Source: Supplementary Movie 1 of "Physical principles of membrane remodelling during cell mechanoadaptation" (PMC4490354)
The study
The authors grow mouse embryonic fibroblasts on fibronectin-coated, stretchable silicone (PDMS) sheets. They change the cells' spreading area with a biaxial stretch device, or their volume with medium osmolarity, and film how the plasma membrane responds.

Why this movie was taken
It is part of the basic description of the response to stretch. Cells are transfected with the fluorescent membrane marker pEYFP-mem (called YFP-mb in the caption), shown in grey. Two cells are shown, each before and after stretching: top, 6% linear strain (about 12% more surface area); bottom, 10%. Labels in the frames read "relaxed", then "strain" with the percentage. White boxes mark the zones enlarged at right. Stretch is equal in all directions in the plane and is held constant once applied. No clock is printed and the frame interval is not given. Scale bar 20 µm. Photobleaching is not corrected, and re-centring and refocusing after the cell moves with the stretch add further dimming.

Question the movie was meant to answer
How does the cell membrane respond to stretch, and does the response depend on stretch magnitude?

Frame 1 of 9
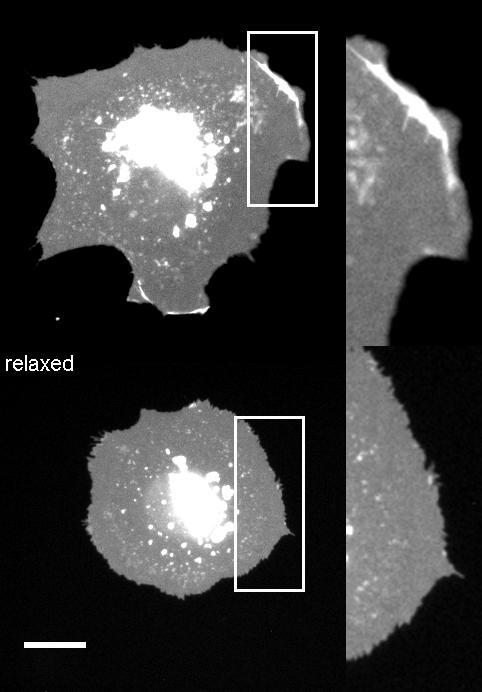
Each fibroblast here is held by adhesions to fibronectin on an elastic sheet, so stretching the sheet will pull its basal surface outward and demand more plasma membrane area. Lipid bilayers are known to tolerate only a few percent of area strain before rupturing, so the cell must draw on folded membrane, add membrane by exocytosis, or let tension rise. The experiment asks which reserves are used and whether the answer changes with strain.

The membrane marker pEYFP-mem reports roughly how much membrane lies under each pixel. It labels the flat cell surface evenly, while a saturated perinuclear mass, probably Golgi and recycling endosomes, and scattered puncta, probably vesicles, show a large internal pool.

Both cells are relaxed and well spread. The upper cell is pulled into concave edges between anchored corners, as expected for a contractile actin cortex. It carries intense ridges along its boxed margin and lower protrusion, most likely ruffles where membrane is folded over itself, and so a visible surface reserve. The lower cell is rounder, with short spikes around its rim, probably filopodia or retraction fibres, and almost no large ruffles. The two cells therefore start with different visible reserves, which matters when comparing their responses to 6% and 10%.

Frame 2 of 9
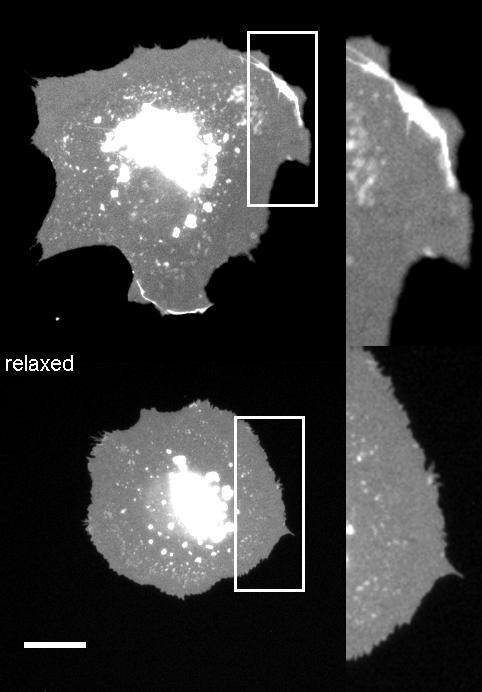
The upper fibroblast is reshaping its ruffles before any stretch is applied, while its overall outline and adhesive corners stay put. Along the boxed margin the folded ridge persists, but thin strands now run further back along the edge. Its faint forward tail has gone, leaving a sharp end where the margin has become notched. On the lower protrusion, two separate ridges now form one nearly continuous fold.

This fits ordinary ruffling, in which actin polymerization pushes out a lamellipodium, and parts that fail to adhere lift and fold back over the cell. The flat, evenly labelled lamella outside the boxed ridge supports a fold lying on the upper surface rather than at the rim itself. Actin is not labelled, so that driver is inferred.

The lower cell keeps its spiky rim and shows no clear change. The baselines therefore differ: ruffle turnover in the upper cell is spontaneous, so only a change beyond it can be credited to stretch.

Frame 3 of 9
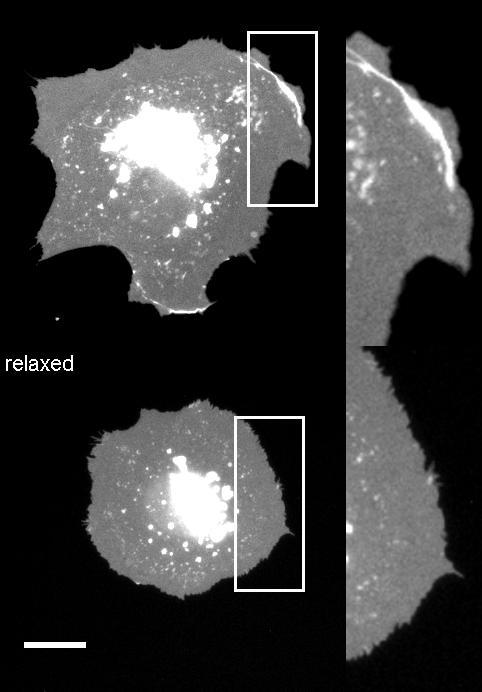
The upper fibroblast is still relaxed, yet its surface reserve is shrinking and smoothing on its own. The boxed fold narrows to a cleaner arc and loses the spike that pointed back over the lamella, and the small bright spot on the concave edge below it disappears. On the lower protrusion, the side arm of the fold breaks into a faint, beaded line while the segment along the tip persists. The folded membrane is probably flattening back into the cell surface as its actin support turns over.

A few faint puncta now lie just behind the boxed fold. They could be small macropinosomes pinched from the collapsing ruffle, but remnants of the fold itself would look the same. The vesicle cluster further in has also rearranged, consistent with ongoing membrane traffic.

The adhesive corners hold, and the lower cell is essentially unchanged. Some ruffle loss therefore needs no stretch, so stretch must flatten folds faster or more completely to be credited.

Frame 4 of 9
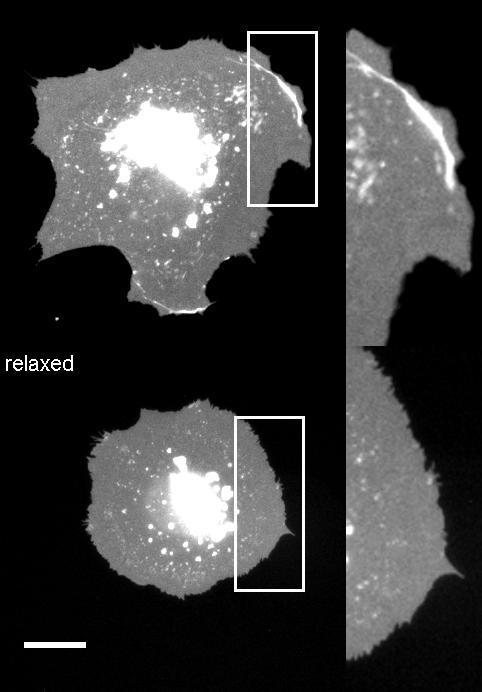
The upper fibroblast keeps losing folded membrane from its main ruffle while still relaxed. The boxed fold remains a continuous, intensely labelled arc, but its area falls by about another tenth, so the shrinkage seen in the last interval is continuing rather than reversing. The ruffle is probably settling back into the cell surface as its actin support turns over. The short beaded strand just behind its lower end persists, which could be a small secondary fold or a part of the ruffle left behind as it narrows. The fold along the tip of the lower protrusion keeps nearly its full size, with its thin side arm still attached, so the loss is local to one ruffle rather than a change across the whole cell.

Puncta in the cluster behind the boxed margin have rearranged again, which fits continuing vesicle traffic, although individual vesicles cannot be followed at this spacing. The outline holds.

The lower fibroblast is essentially unchanged: its tapered spike and fringed rim stay in place, suggesting stable attachment. Both cells thus keep different surface reserves, one with large ruffles, though dwindling, and one with almost none.

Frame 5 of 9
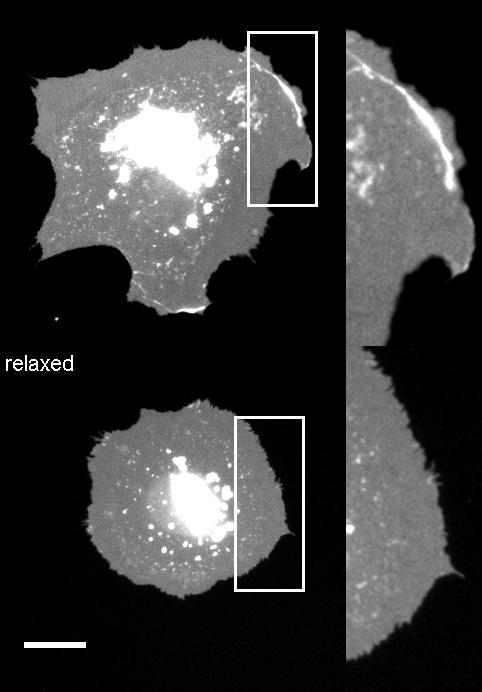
The upper fibroblast is starting to fold membrane at a new site while still relaxed, even as its main ruffle goes on shrinking, so its visible reserve is both moving and dwindling before any stretch. The corner below the boxed ridge changes from blunt to a narrow, curved hook, and pEYFP-mem brightens in a thin line along its tip. The edge is probably curling back into a small ruffle, though membrane bunching as the corner partly retracts would look similar. Either way, this corner is mobile rather than firmly anchored.

The main boxed fold is still continuous but has now lost between a quarter and a third of its starting area. The beaded strand behind its lower end is fading too, which suggests a transient side fold rather than a stable structure. On the lower protrusion, the strong signal is concentrated in a shorter stretch of the tip, with the rest reduced to thin strands.

The lower fibroblast keeps its spiky rim and lacks large ruffles, so the contrast between the two baselines remains, but the upper cell's ruffle loss has clearly begun without stretch.

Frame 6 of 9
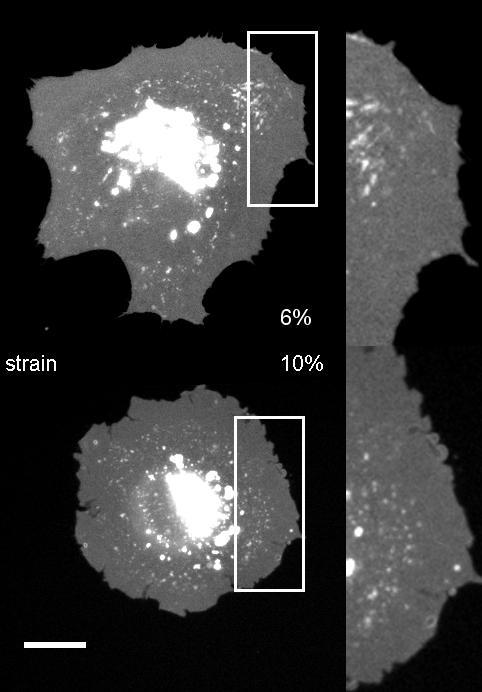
Both fibroblasts have now been stretched, and they meet the area demand differently. Under 6% strain, the upper cell has lost nearly all its visible folds within one interval: the boxed ruffle and the protrusion fold are gone, leaving an almost even lamella with one thin line at the upper margin. Folds were already shrinking, but never this abruptly, so stretch probably pulled them flat. They held only about 1% of the footprint's worth of extra membrane signal, a lower bound because they saturate. The outline widens by only about 3% (5% in area), so parts of the edge probably slipped or drew in, as at the hooked corner, now a thin tail. Dimming cannot be read as membrane dilution, because bleaching and refocusing contribute.

Under 10% strain, the lower cell widens by about 13% (28% in area), so its attachments follow the sheet fully. Its fringe of spikes gives way to a smoother, notched rim with narrow clefts and small ring-shaped profiles. Several clefts are dimmer than the lamella but not black, so membrane still spans them, perhaps where only one of the two surfaces has parted. The rings may be small blebs or resealed loops of membrane, though refocusing prevents a firm identification. This cell strains at its margin, but starting reserve, achieved stretch and nominal strain are confounded here.

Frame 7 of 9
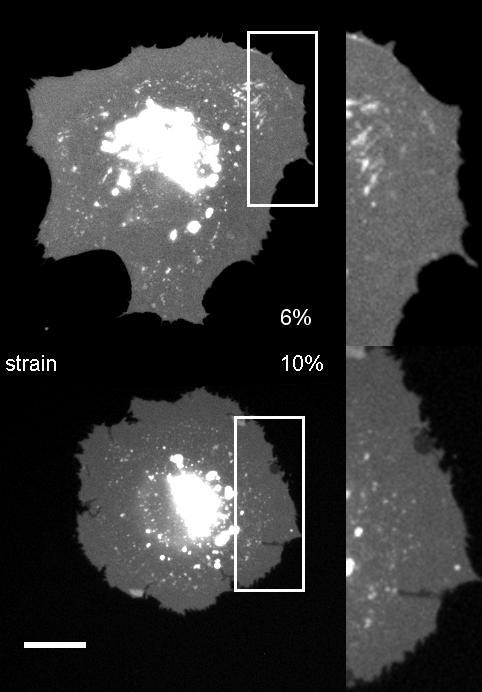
The lower fibroblast keeps remodelling its margin although the 10% strain is now constant, so this is a delayed response rather than passive stretching alone. The ring-shaped profiles along the rim have gone, which favours short-lived blebs or membrane loops over lasting structures. Where the boxed pair sat, the rim is ragged beside a rounded patch of about 10 µm². Its pEYFP-mem signal is close to half that of the lamella, as expected if one of the cell's two membranes has opened there and the other remains.

Near the pointed corner, a faint line has become a distinct cleft running into the lamella. Membrane signal remains along it, so it is probably a slit in one layer rather than a split through the whole edge. Fine spikes fringe the rim again while the footprint shrinks by about 3%, so the edge is probably receding between points that stay attached rather than growing new filopodia. Two small bright patches at the rim suggest membrane gathered locally into folds as the edge draws back. Fewer puncta stand out, but bleaching or focus could explain that.

The upper fibroblast holds its shape and regains no large ruffles, so its visible reserve stays flattened while its vesicles rearrange.

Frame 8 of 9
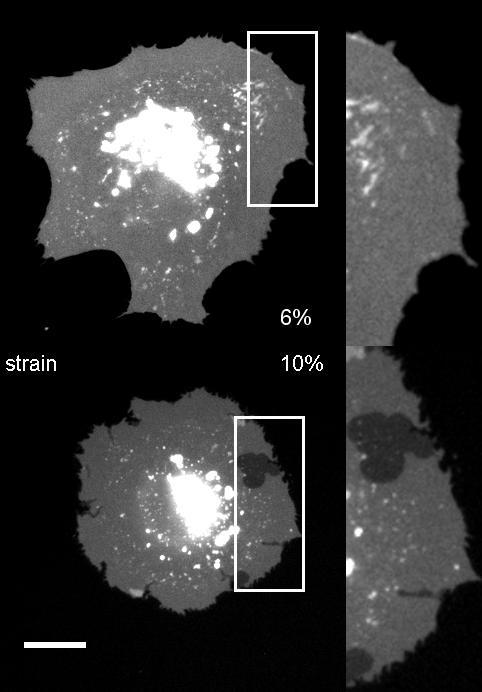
The lower fibroblast, held at 10% strain, is probably failing at its surface: one of its two plasma membranes seems to have opened and peeled back while the other stays in place. The small weak patch at the boxed rim has grown inward within one interval, from about 10 to about 100 µm², into a lobed area more than 10 µm across. A second, rounder one of about 15 µm² has appeared near the lower margin, beside a cleft already present there. Both keep an even pEYFP-mem signal about half that of the lamella, which fits one remaining membrane layer. Their smooth, scalloped borders suggest merging round openings widened by tension. A large vacuole is less likely, since it should add membrane, not remove signal. Which layer opened cannot be told.

The pointed corner and most of the rim hold, so the adhesions have largely not let go, although the edge recedes slightly and is more ragged. The long cleft near the pointed corner has not widened, so not every slit becomes an opening.

The upper fibroblast, at 6%, only rearranges its vesicles, and no opening of this kind appears in it.

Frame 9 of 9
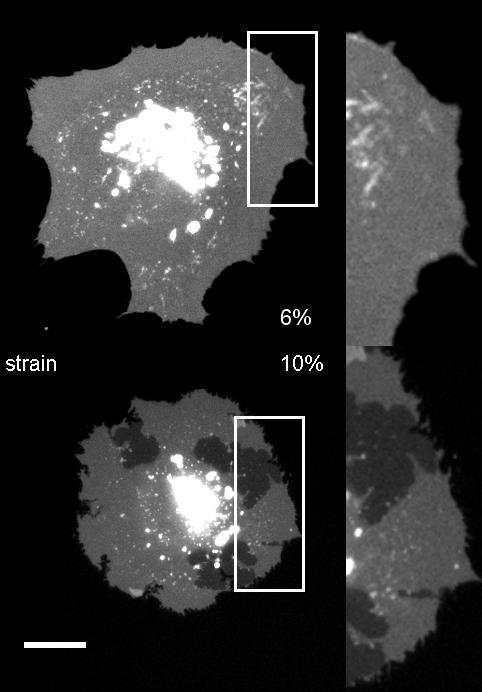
The lower fibroblast's surface failure is spreading under constant 10% strain, probably because tension keeps widening openings in one membrane layer faster than the cell can reseal them. The boxed opening has extended toward the cell centre, the lower one has become a cluster of merging lobes, and new ones have appeared above the perinuclear mass and near the opposite margin. Together they cover roughly 480 µm², more than a tenth of the footprint and about four times the area one interval earlier. Each keeps an even pEYFP-mem signal near half that of the lamella, as one remaining layer would. The opening near the opposite margin adjoins clefts that were already there, so rim damage may seed them. A few puncta and short strands persist inside, perhaps trapped vesicles or tethers; in supported double bilayers, similar threads mark sites where the two layers are pinned (PMC5102442).

Branched gaps cut deeper into the rim, some as dark as background, so no membrane remains there. The overall outline nearly holds, so adhesions still bear load. In other cells, calcium entry reseals wounds within seconds, with lysosomal exocytosis required (PMC3776555); here no closure is visible.

The upper fibroblast, at 6%, shows no openings and no large ruffles. The contrast fits a limit to the membrane reserve, but two cells with unequal ruffles cannot isolate strain magnitude.

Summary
Adhesions to fibronectin couple each fibroblast to the elastic sheet, so stretch demands more surface area, which must come from folds, internal membrane or rising tension. No clock is printed, so timing is by frame. In frames 1-5, both cells are relaxed. The upper cell reshapes large ruffles: the main one loses between a quarter and a third of its area without disappearing, and a new fold starts at a mobile corner. The lower cell has a spiky rim and few visible folds. By frame 6, both have been stretched. At a nominal 6%, the upper cell widens only about 3% and loses nearly all its ruffles, probably pulled flat; through frame 9 it shows no openings and no large ruffles while its vesicles rearrange. At 10%, the lower cell widens about 13% and its rim becomes notched and cleft. From frame 7, under constant strain, weak patches with about half the lamella's signal appear and grow, from about 10 to 110 to 480 µm² in frames 7, 8 and 9, probably openings in one of its two membrane layers. Its edge recedes by about 4% in area and becomes ragged, but most of the outline holds, so its adhesions still bear load.

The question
The movie answers partly. It shows that one cell loses its ruffles on stretching: folds present through frame 5 are nearly all absent from frame 6 onward, a far more abrupt loss than the gradual shrinkage before stretch. The visible folds held extra membrane signal worth only about 1% of the footprint, a lower bound because they saturate, so they probably did not supply the whole area gain of about 5%. It also shows delayed, progressive damage in a cell at 10% (frames 7-9), consistent with area demand exceeding the available membrane. Dependence on magnitude is not established: there is one cell per strain, the cell that failed began with few visible ruffles, and the two outlines followed the sheet to different degrees. In a companion movie, cells at 12% and 21% strain show no such openings in the few stretched frames before release, so larger strain does not always damage cells this way at once. Exocytosis, finer folds and tension are not measured, and uncorrected dimming prevents reading intensity changes over time as membrane dilution. Release from stretch is not shown.

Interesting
1. The weak areas in the 10% cell have smooth, lobed borders and an even residual label close to half that of the lamella (frames 7-9). They resemble the floral pores of supported double bilayers, where the upper layer opens while the lower stays on the support (PMC5102442). Moderately sure. Test with a membrane-impermeant dye, a cytosolic marker and confocal sections or electron microscopy.

2. Failure is delayed and appears at several separate sites (frames 7-9), although strain is constant. Most openings begin beside rim rings or clefts already present in frame 6, though one long cleft never widens. Early slits at the strained margin may seed openings that tension then enlarges, or repair may fail. The delay and the sites are clear, the cause uncertain. Test with faster imaging, an actin label, tension probes and altered calcium.

3. The 6% cell regains no large ruffles while held stretched (frames 6-9). Raised tension may oppose protrusion, or the excess membrane may simply be spent. In a companion movie of another cell at 6%, bright folds appear at the edge only after release, within a few minutes, which fits either idea. Low confidence, because observation is short and imaging could damage the cell. Test with longer holds, unstretched imaging controls, tether pulling and a Rac activity reporter.

